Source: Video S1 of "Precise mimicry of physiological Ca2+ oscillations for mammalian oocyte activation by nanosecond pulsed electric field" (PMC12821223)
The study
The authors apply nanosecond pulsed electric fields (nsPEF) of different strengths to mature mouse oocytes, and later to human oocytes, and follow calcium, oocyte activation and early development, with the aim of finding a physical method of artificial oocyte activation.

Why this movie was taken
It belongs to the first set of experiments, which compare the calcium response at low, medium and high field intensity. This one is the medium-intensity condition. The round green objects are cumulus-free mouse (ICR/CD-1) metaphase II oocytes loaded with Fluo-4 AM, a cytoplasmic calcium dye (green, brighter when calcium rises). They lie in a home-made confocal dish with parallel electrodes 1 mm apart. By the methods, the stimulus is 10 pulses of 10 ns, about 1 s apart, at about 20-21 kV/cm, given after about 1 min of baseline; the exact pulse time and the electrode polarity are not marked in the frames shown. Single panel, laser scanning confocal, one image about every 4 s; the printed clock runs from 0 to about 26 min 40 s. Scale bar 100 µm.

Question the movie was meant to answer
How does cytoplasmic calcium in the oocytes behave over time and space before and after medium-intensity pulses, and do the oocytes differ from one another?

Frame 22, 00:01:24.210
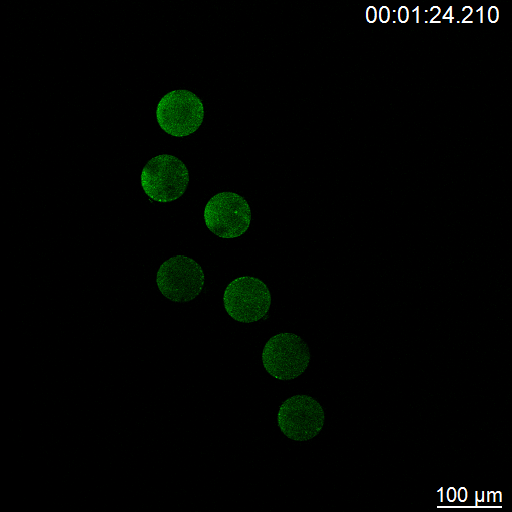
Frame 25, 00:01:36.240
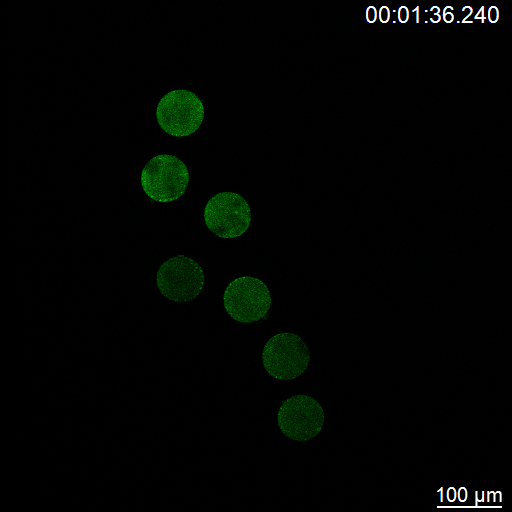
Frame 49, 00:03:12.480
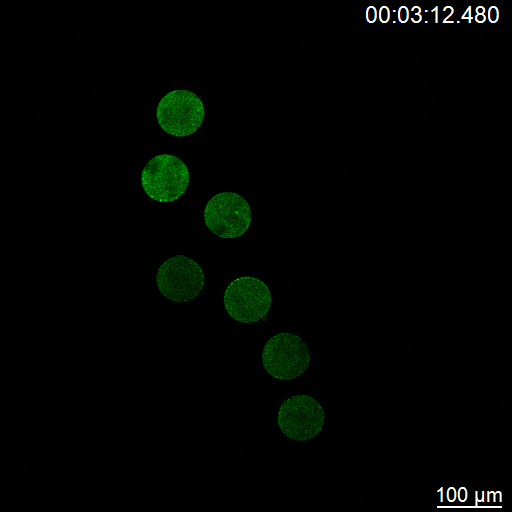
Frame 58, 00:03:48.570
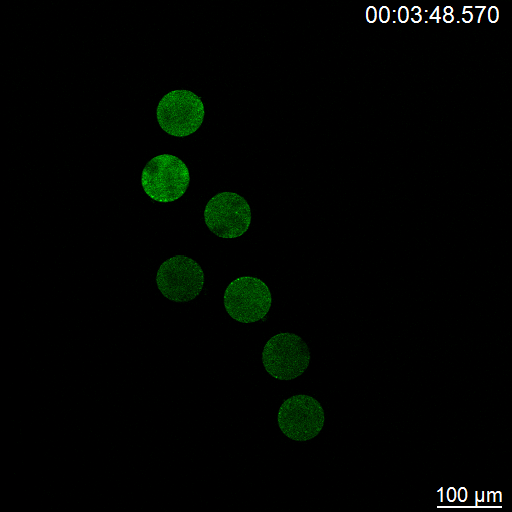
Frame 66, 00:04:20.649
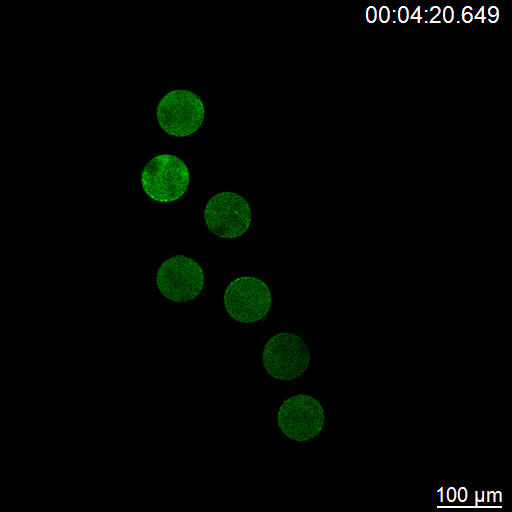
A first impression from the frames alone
A second abrupt, synchronous and one-sided calcium rise occurs at about 3:05 with no marked stimulus. Every oocyte jumps within one or two images about 105 s after the first shared rise, again on the same flank. The background describes only one train. A repeated train is the likeliest inference. It matters because all large transients follow this event rather than the first, so the condition shown may be a double stimulation with a priming effect.

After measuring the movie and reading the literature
An unmarked second electric jolt probably precedes egg oscillations
In a movie said to show egg calcium oscillating by itself after one set of electric pulses, all seven eggs jump together again, on the same side, about 106 seconds later, as though pulsed a second time, although no second pulse is reported and no pulse record is available.

No pulse log, marker or one-train movie is available, so the cause below is inferred and priming is untested. Everything rests on one movie of seven oocytes.

A mouse egg hit by nanosecond pulses gains calcium first on the side facing the positive electrode. Spontaneous egg waves rise through the whole cell at each cell's own time. These signatures let the movie say which rises were driven from outside.

The first shared rise begins in frame 21 and is full in frame 22; all seven oocytes brighten from the left. Six then fall back partly; O2 keeps climbing. At frames 47-48 it happens again: seven of seven rise by 9-35 % of baseline, left side leading, with left/right ratios of 2.1-6.6. None of 18 later waves has such a bias (0.39-1.16). Outside these two events, never do more than two of seven flanks jump together.

Frame 47 adds a finer clock. After removing drift, only the two lowest oocytes have started (z 4.8 and 7.6; others 1.4 or less). If scanning runs top to bottom, one event struck at about 3:07, roughly 106 s after the first. Background, position and frame identity show no artefact.

Some measurements point the other way. The second jump is under half the first. It is not followed by a fall in six of seven. Six of seven were already drifting upward. The size correlation between the events is not significant without O2. These leave room for a biological contribution, but not for an explanation of why seven separate cells start together on one side. A second field stimulus remains the best reading (about 88 %).

The paper cites this video for oscillations 'without additional nsPEF application', after an 'unprompted' spike with uniform rise. Methods give 10 pulses, and repeated medium trains only every 20 min. All figures were opened and none shows this event; the pictures of Figs S1-S3 could not be shown. Fig. 1b and 1e come from recordings unlike this one, so the paper's wider claim may stand on single-train data. This finding concerns the video only.

The later waves look self-generated. Four of seven oocytes reach half-height about 50-65 s after the second event, but three do not, and O2 was already high, so priming stays open. Extra pulses adding synchronous spikes is known in stem cells; split nanosecond doses sensitised cells to dye but not to calcium. The effect is ordinary. What is left is a correction: check the log, and compare one train with two.

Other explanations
1. Spontaneous second spike, as the paper words it ('unprompted', about 1.35 min). About 4 %. For: expected delay (81 s) is not far from 106 s; 6 of 7 were already drifting up. Against: 7 of 7 synchronous and left-led; 0 of 18 later waves are.
2. Endogenous re-release or re-opening at the injured flank. About 3 %. For: same flank; the pre-event drift; no fall afterwards in 6 of 7. Against: seven separate cells would share one delay to within the scan, although their drifts ranged from 0.7 to 18 % of F0 per min.
3. Other shared outside cause (mechanical, fluid, stray discharge). About 4 %. For: no log. Against: no displacement, same direction in 7 of 7.
4. Laser, gain, focus or file artefact. About 1 %. Against: one-sided, steady background, no repeats, no shift.

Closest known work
Nearest: PMC5397732 (opened, passages): Hanna et al. 2017; 100-microsecond pulses give synchronous calcium spikes in mesenchymal stem cells and further pulses impose extra spikes. Same: extra pulse, extra synchronous spike. Differs: cell type, pulse length. Left as new: only that the published oocyte video shows such an event unreported.
PMC12821223 (opened): source. Same: anodal-side first rise; repeated trains give repeated rises. Differs: calls the second spike unprompted.
PMC10647260 (opened, passages): split nanosecond doses with live calcium imaging in neuroblastoma and stem cells; no calcium sensitisation. Differs: cells; speaks against assuming priming.
PMC5591300 (opened, passages): conditioning nsPEF makes a second train up to 2.5-6 times more effective for propidium uptake, with waits of 30 s or more. Same: similar gap. Differs: dye uptake, not calcium waves; here the immediate second jump is smaller.
PMC5910485 (search opening only, not opened): side of dye entry after nanosecond pulses.

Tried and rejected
Gain or laser step: rejected. Stage shift: rejected. Duplicated frames: none. Chance synchrony of ordinary waves: rejected (0 of 18 later waves left-led; at most 2 of 7 flanks together). That Fig. 1e is a crop of this movie: rejected. My use of the between-event size correlation as evidence: withdrawn, as it is not significant without O2. Priming, pulse number and train length: not testable here. First reader corrected: onset frame 47-48, not 46; 'all large transients follow this event' is too strong, since O2 had reached +90 % and was climbing before it.

